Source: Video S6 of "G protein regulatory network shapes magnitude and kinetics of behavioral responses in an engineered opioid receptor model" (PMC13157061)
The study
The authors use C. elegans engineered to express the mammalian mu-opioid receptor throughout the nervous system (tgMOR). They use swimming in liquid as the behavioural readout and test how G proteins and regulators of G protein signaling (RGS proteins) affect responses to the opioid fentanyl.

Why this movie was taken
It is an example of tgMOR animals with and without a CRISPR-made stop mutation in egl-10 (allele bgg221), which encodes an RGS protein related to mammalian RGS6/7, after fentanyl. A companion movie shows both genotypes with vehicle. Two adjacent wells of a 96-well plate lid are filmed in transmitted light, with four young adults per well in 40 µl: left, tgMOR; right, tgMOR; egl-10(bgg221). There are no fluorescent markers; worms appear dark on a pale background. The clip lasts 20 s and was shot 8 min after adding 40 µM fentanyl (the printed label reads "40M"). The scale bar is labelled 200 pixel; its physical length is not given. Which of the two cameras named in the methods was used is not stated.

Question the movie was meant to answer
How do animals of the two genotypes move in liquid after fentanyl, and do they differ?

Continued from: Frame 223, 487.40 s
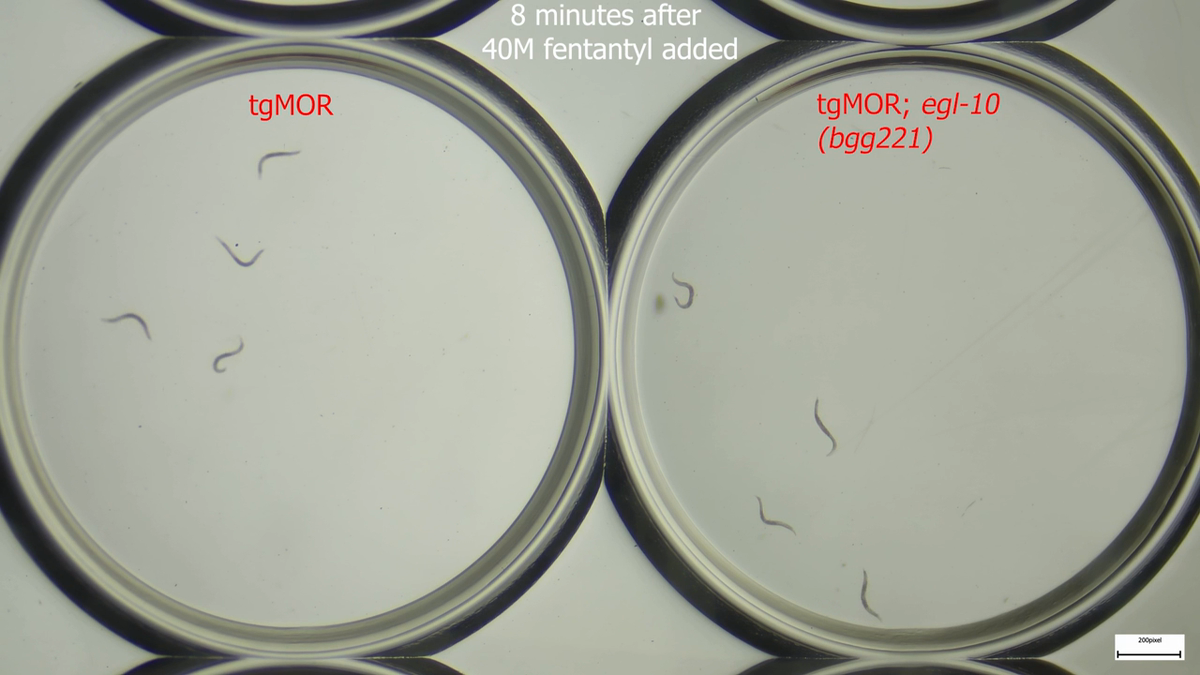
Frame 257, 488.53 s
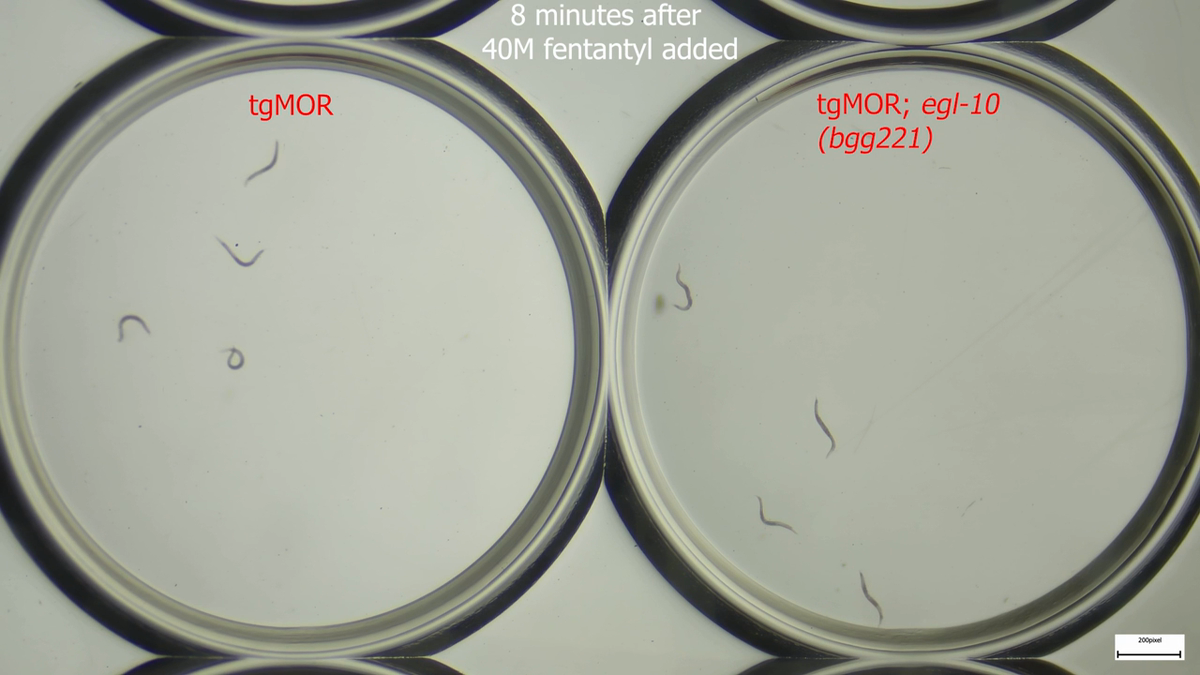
The tgMOR circuit still alternates excitation between the two body sides, in three different ways. The uppermost swims forward regularly, returning to the same phase in about 0.7 s. The lower animal continues its reversal with very deep tail-led bends: it curls almost closed on one side by 487.77 s, opens through an S, and closes its tail end into a loop on the other side by 488.53 s. A half-cycle takes about 0.75 s, so backward bending is strong but slow. The leftmost straightens with little counter-bend, then hooks its leading end and deepens into a C on the same side as before, about 1.1 s after the previous one, suggesting weaker drive to the opposite side. Fentanyl could cause this, but deep turning or individual variation could too. The V remains still.

Among the egl-10 mutants, the former ring's outward head bend spreads rearward while its old curl opens at mid-body, so a bend is travelling along the animal over about 1–2 s. The C straightens likewise as its second bend moves back. The rim animal makes one moderate C and straightens without a deep opposite bend; the fourth stays nearly still. The slow travelling bends suggest that coordination survives in two mutants while motor drive is low, consistent with prolonged GOA-1 signalling.

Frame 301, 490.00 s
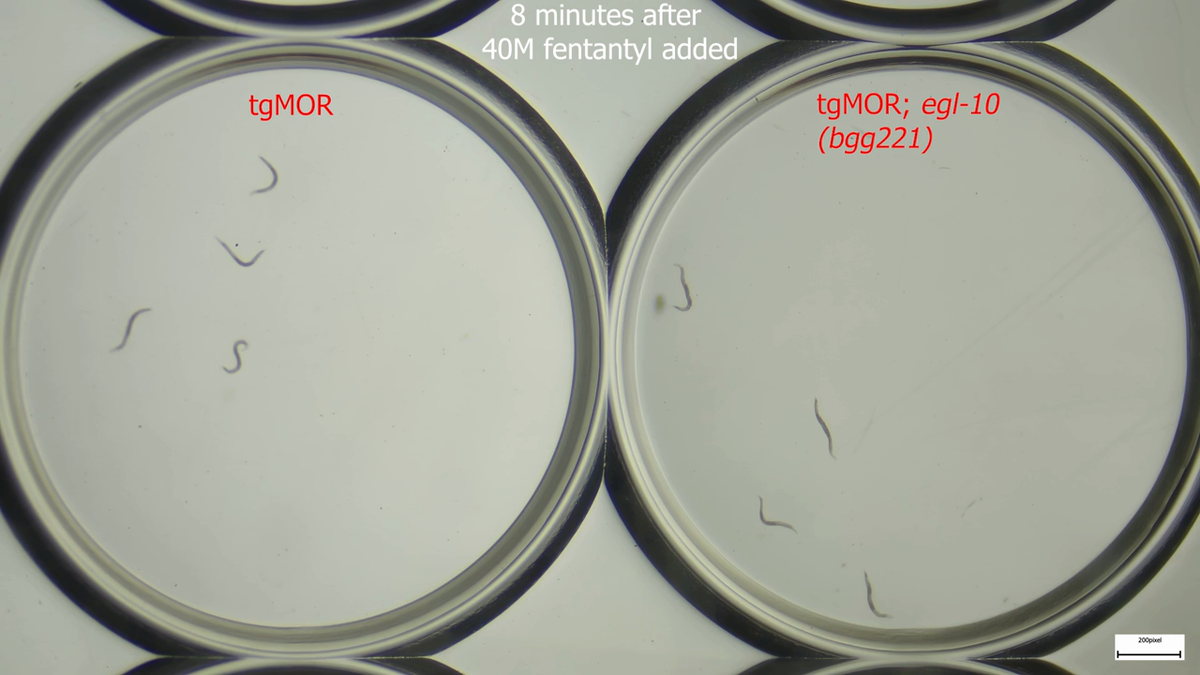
The lower tgMOR animal seems to be ending its reversal with a deep turn. Its tail end hooks tightly, the body nearly closes at about 489.47 s, and from 489.6 s the other end, probably the head, curls strongly as the body forms a tight S. In other work a reversal followed by a deep head-led coil is a standard way to change direction (PMC5030097), so this slow sequence is more likely a manoeuvre than failing contraction. The uppermost stays regular, repeating its phase in about 0.7 s. The leftmost makes a brief, shallow counter-bend, then returns to its favoured side and curls tighter until about 489.5 s, 1.2 s after its previous deep bend. It opens into an S by 490.0 s, so this hold too is transient; delayed drive to the other side could explain it, with fentanyl's share unknown. The V remains still.

Among the egl-10 mutants, the rim animal makes one moderate C, then only shallow shape changes for over a second. The former ring straightens further as its counter-bend moves back, and the C becomes almost straight. The L-shaped animal barely moves. Low motor drive persists, consistent with prolonged GOA-1 signalling.

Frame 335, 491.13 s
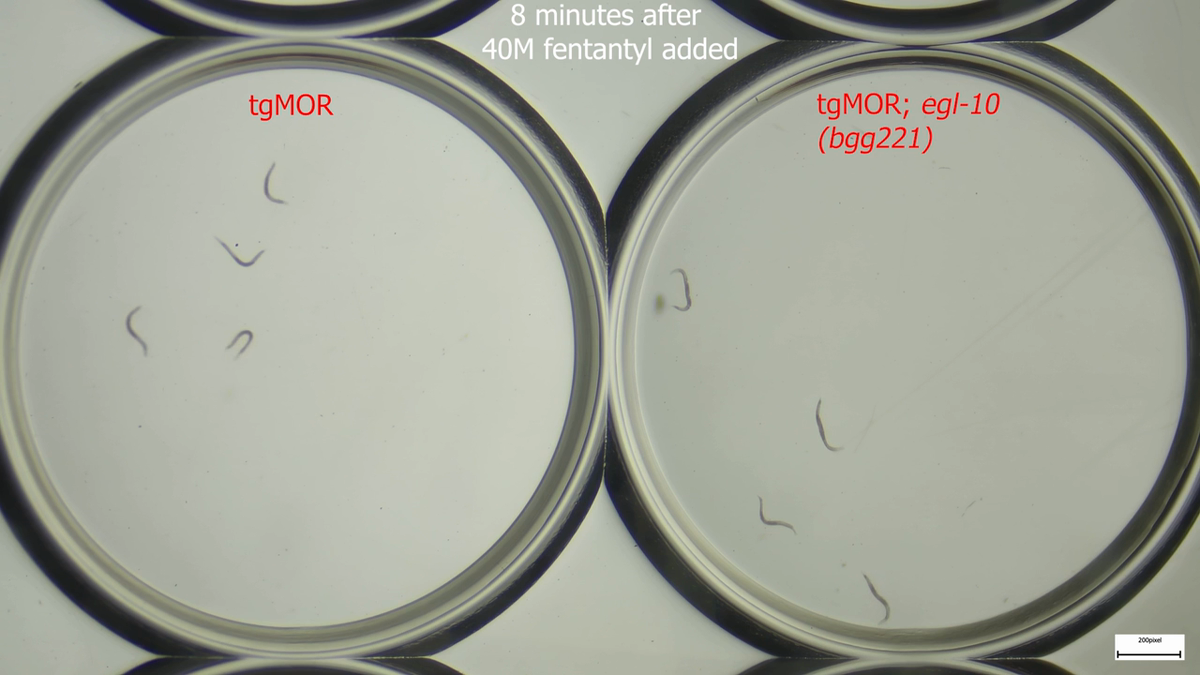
The lower tgMOR animal holds its deep turn and then comes out of it. From 490.0 to about 490.8 s it stays in an S while the hook at its probable head end tightens into a loop. The loop crosses the body near 490.95 s and the rear bend fades, leaving a hairpin by 491.13 s. Muscle on both sides contracts strongly, so weakness is unlikely; a reorienting coil after its reversal explains the slow phase without requiring drug-delayed propagation. The uppermost keeps its beat (about 0.73 s per cycle). The leftmost straightens, hooks its lower end and passes that bend through a deep C without coiling, 1.2 s after its previous deep bend, so its stroke is smoother than before. The V remains still.

Among the egl-10 mutants, the animal nearest the tgMOR well curls its head end back toward the original side, and the C, having straightened, bends its head end to its original side too. Both now alternate head bends, but over many seconds. Renewed bending implies active muscle drive, so passive relaxation alone does not suffice. The rim animal makes two moderate-to-shallow bends about 0.8 s apart; the fourth stays still. Such slow output fits prolonged GOA-1 signalling.

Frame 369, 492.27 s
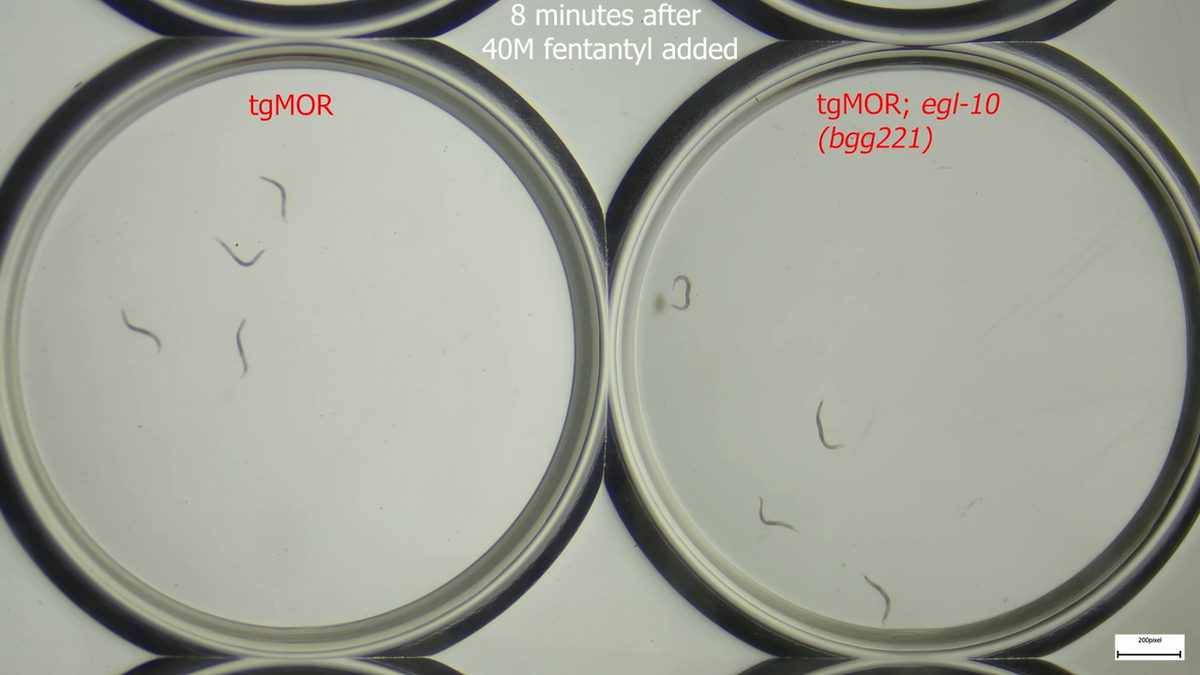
The lower tgMOR animal is swimming forward again, so its circuit has switched back from reversal and turn. The hairpin opens through a shallow S by 491.5 s, and a new hook at the lower end, the head, runs rearward as a C by 491.9 s. It then counter-bends, and the next matching bend follows after about 0.67 s, its earlier forward pace. Its head now points well over 90° from its heading before the reversal, so the whole slow episode worked as a change of direction rather than progressive paralysis. The uppermost keeps its 0.73 s beat. The leftmost nearly straightens, hooks its lower end to its favoured side and forms a U, then reverses that end by 492.27 s; deep bends on that side still recur every 1.2 s, so its bias persists. The V remains still.

Among the egl-10 mutants, the animal nearest the tgMOR well curls its head end further inward, returning toward its original ring. The C's head end stays bent to its original side, about 12 s after it first held that shape. Both can contract actively, but much too slowly for swimming. The rim animal repeats moderate bends about 0.8–0.9 s apart, and the fourth barely moves. Slow drive again suggests weakened motor output, consistent with prolonged GOA-1 signalling.

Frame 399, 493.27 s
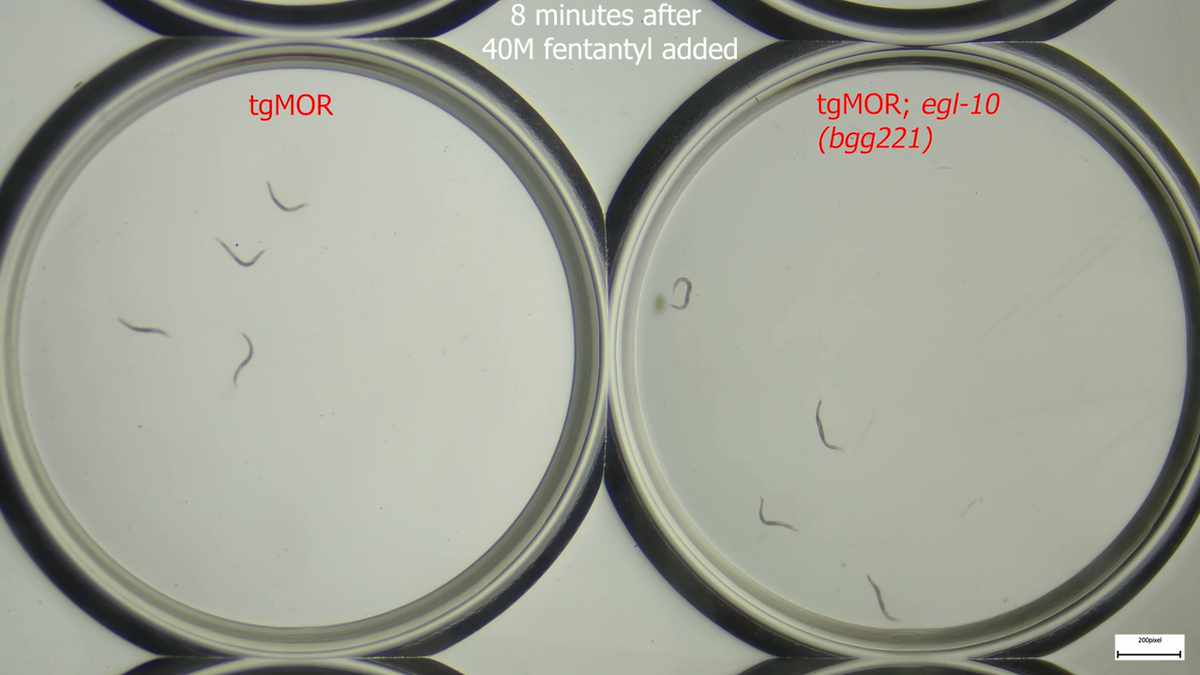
The lower tgMOR animal has settled back into a steady forward swim, so its circuit hands excitation from one side to the other promptly again. It passes from a shallow S into a C, bends the opposite way by 492.77 s and regains its starting shape by 492.93 s, a cycle of about 0.67 s that matches its early rate. The uppermost also cycles in about 0.67 s, alternating evenly. The leftmost bends briefly one way, then folds its lower end tightly back on its favoured side. It keeps that fold for about 0.3 s while the loop widens, then is almost straight by 493.27 s. Its side bias therefore persists, probably through uneven drive rather than weak muscle. The V remains still.

Among the egl-10 mutants, the rim animal repeats a moderate bend after about 0.8 s, with only a shallow counter-bend against the wall. The animal next to it toward the tgMOR well is unchanged, the one beyond slightly opens its lower end, and the former ring goes on tightening its curl. A fast rhythm thus survives in one mutant, while the others look under-driven, moving over seconds or not at all.

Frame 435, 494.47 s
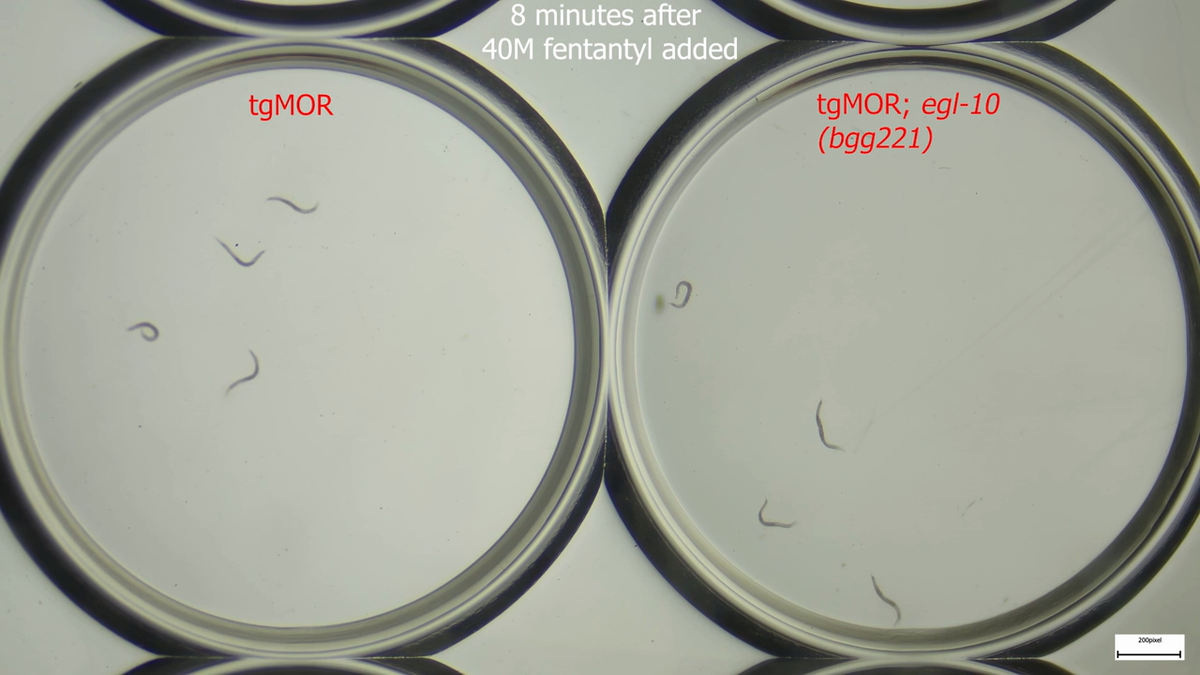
The leftmost tgMOR animal falls back into a coil, but now toward the other side. Its leading end makes a brief hook, nearly straightens by 493.67 s, then curls the same way and closes into a loop by 494.47 s, with no clear opposing bend between. All its deep bends from 484 to 493 s were toward the opposite side as seen from above. Either the bias of its drive has switched, or the animal has rolled about its long axis during the preceding tight fold, which would swap the sides in view. A permanent defect on one body side is therefore not established; strong contraction with missing counter-drive still supports uneven excitation over weak muscle. The lower animal repeats its sequence twice at about 0.6 s per cycle, as fast as at any time so far, which argues against fentanyl progressively deepening its suppression over these seconds. The uppermost keeps its beat of about 0.7 s, and the V stays still.

Among the egl-10 mutants, only the rim animal bends repeatedly, mostly on one side. Its nearest neighbour slowly raises its lower, probable head end, the former ring tightens slightly, and the fourth holds its posture. Slow, local contraction without a stroke still points to low motor drive, consistent with prolonged GOA-1 signalling.

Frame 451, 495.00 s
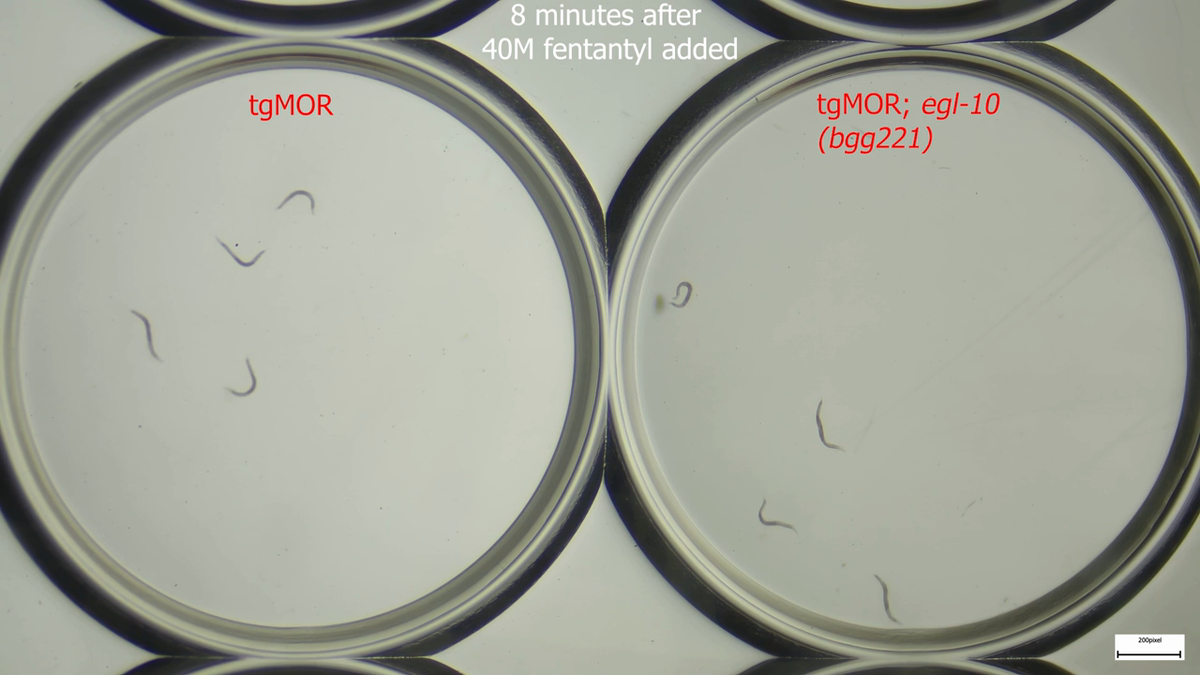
The leftmost tgMOR animal escapes its coil again, so its circuit can still release one side and briefly shift excitation to the other after a stall. It stays looped until about 494.73 s, opens to a U by 494.83 s, and then unfolds through an S to a nearly straight body by 495.0 s. Repeated release argues against fixed contracture and fits intermittent motor drive, although fentanyl's share is unknown. The uppermost passes from a C through an S to the opposite C within about 0.4 s. The lower animal likewise reverses its bend and then forms a deep hook at its lower end, so both keep alternating. The V remains still.

Among the egl-10 mutants, the rim animal makes a moderate bend and then straightens into a gentle S. Its nearest neighbour lowers its head end again, while the other two hold their postures. Sparse or one-sided output continues to fit weak motor drive, possibly through prolonged GOA-1 signalling.

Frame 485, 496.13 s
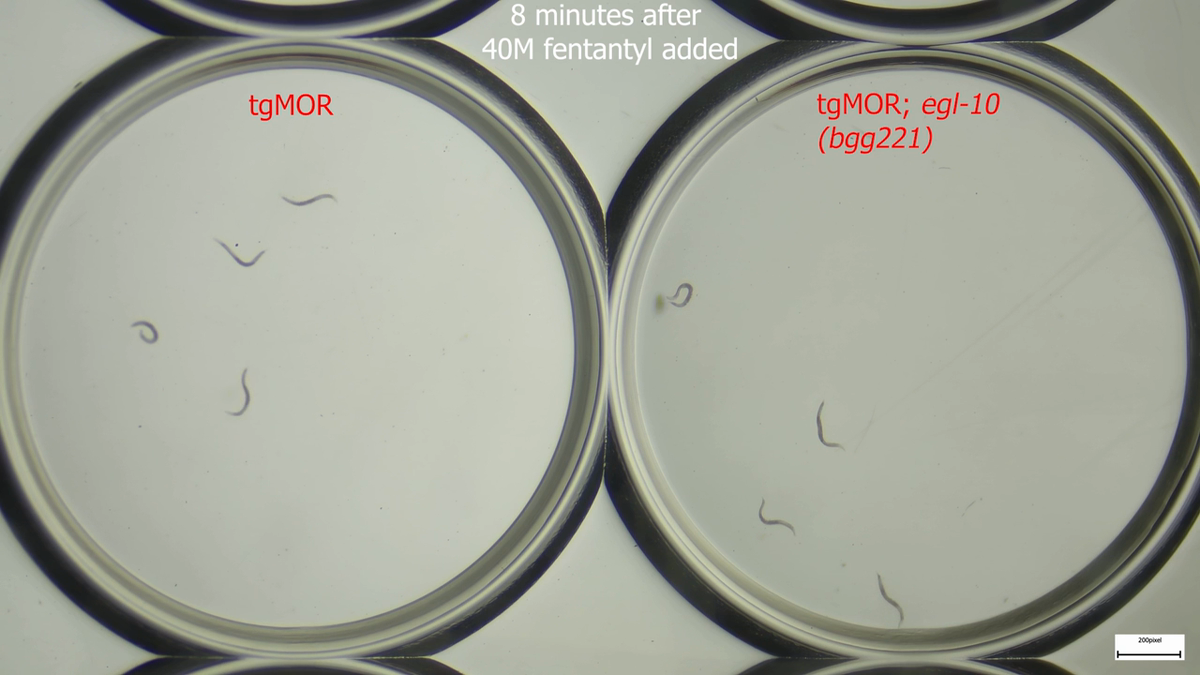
The leftmost tgMOR animal falls into another coil less than a second after escaping the last, on the same side as that coil. Its body is almost straight at 495.2 s. The lower end then hooks, closes into a loop by about 495.57 s and tightens slowly through 496.13 s without a counter-bend. Fast contraction followed by a hold again suggests that drive to the other side is missing or delayed; repeated deep turning remains possible, and fentanyl's share is unknown.

The lower animal repeats its hook, S and opposite C about every 0.6 s, so its brisk rhythm persists, while the uppermost keeps its roughly 0.7 s beat. Frequent coiling therefore reflects one animal's circuit state rather than a uniform drug effect. The V remains essentially still.

Among the egl-10 mutants, the rim animal bends about every 0.8 s, mostly on one side with its head toward the wall; the other three change only slightly. Weak output in one animal and near-quiet in three still fit low motor drive.

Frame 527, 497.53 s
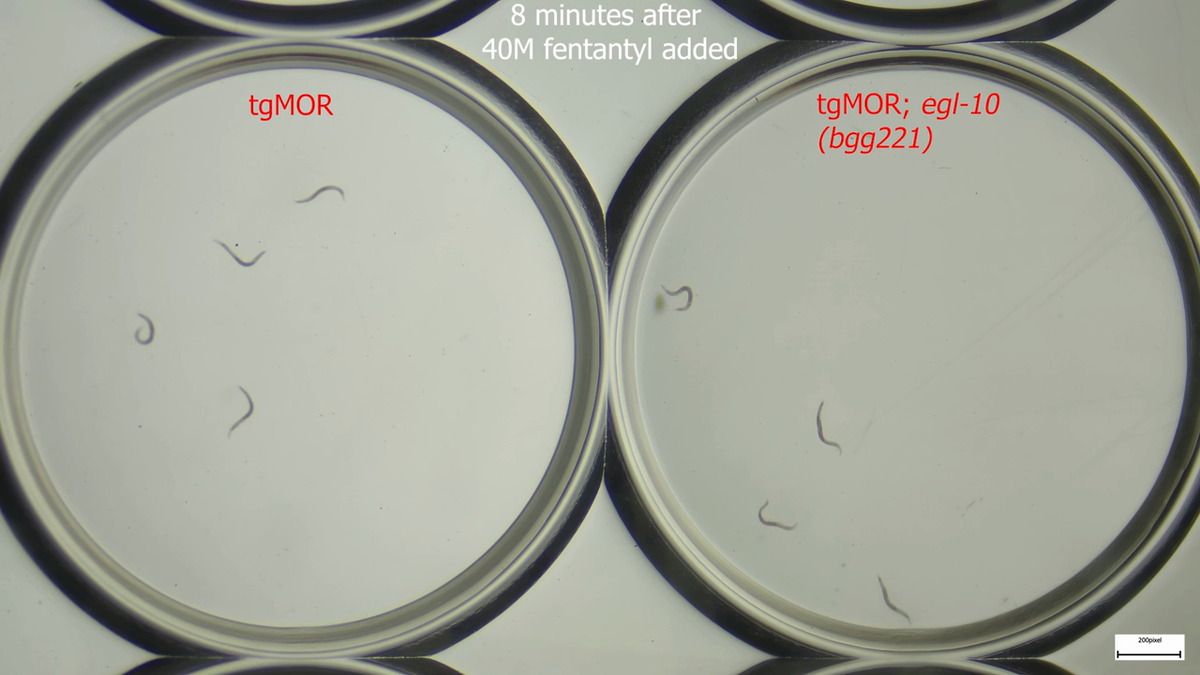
The leftmost tgMOR animal's coiling now looks like a slow, one-sided rhythm. Its coil opens by 496.37 s and unfolds to a gentle S by 496.83 s. The lower end then hooks to the same side as in its last two coils and closes into a loop by 497.53 s. Near-straight phases have recurred about every 1.5–1.6 s, roughly twice its neighbours' cycle time. The pattern generator probably still cycles, but weak drive to the opposite side leaves the coil unopposed for longer; fentanyl's role remains unknown. The lower animal cycles in about 0.6 s, the uppermost in about 0.7 s. The V flexes one end slightly, its first detectable movement, so it is not wholly without muscle activity.

Among the egl-10 mutants, the former ring uncurls again: from about 496.3 s its head end swings steadily outward to the opposite side, but makes no fast stroke. The C's lower end also turns to the side opposite its earlier curl, so each is repeating a slow head-bend alternation. The rim animal bends about every 0.8 s, and its neighbour raises its head end. Slow but ordered bending still fits low motor drive.

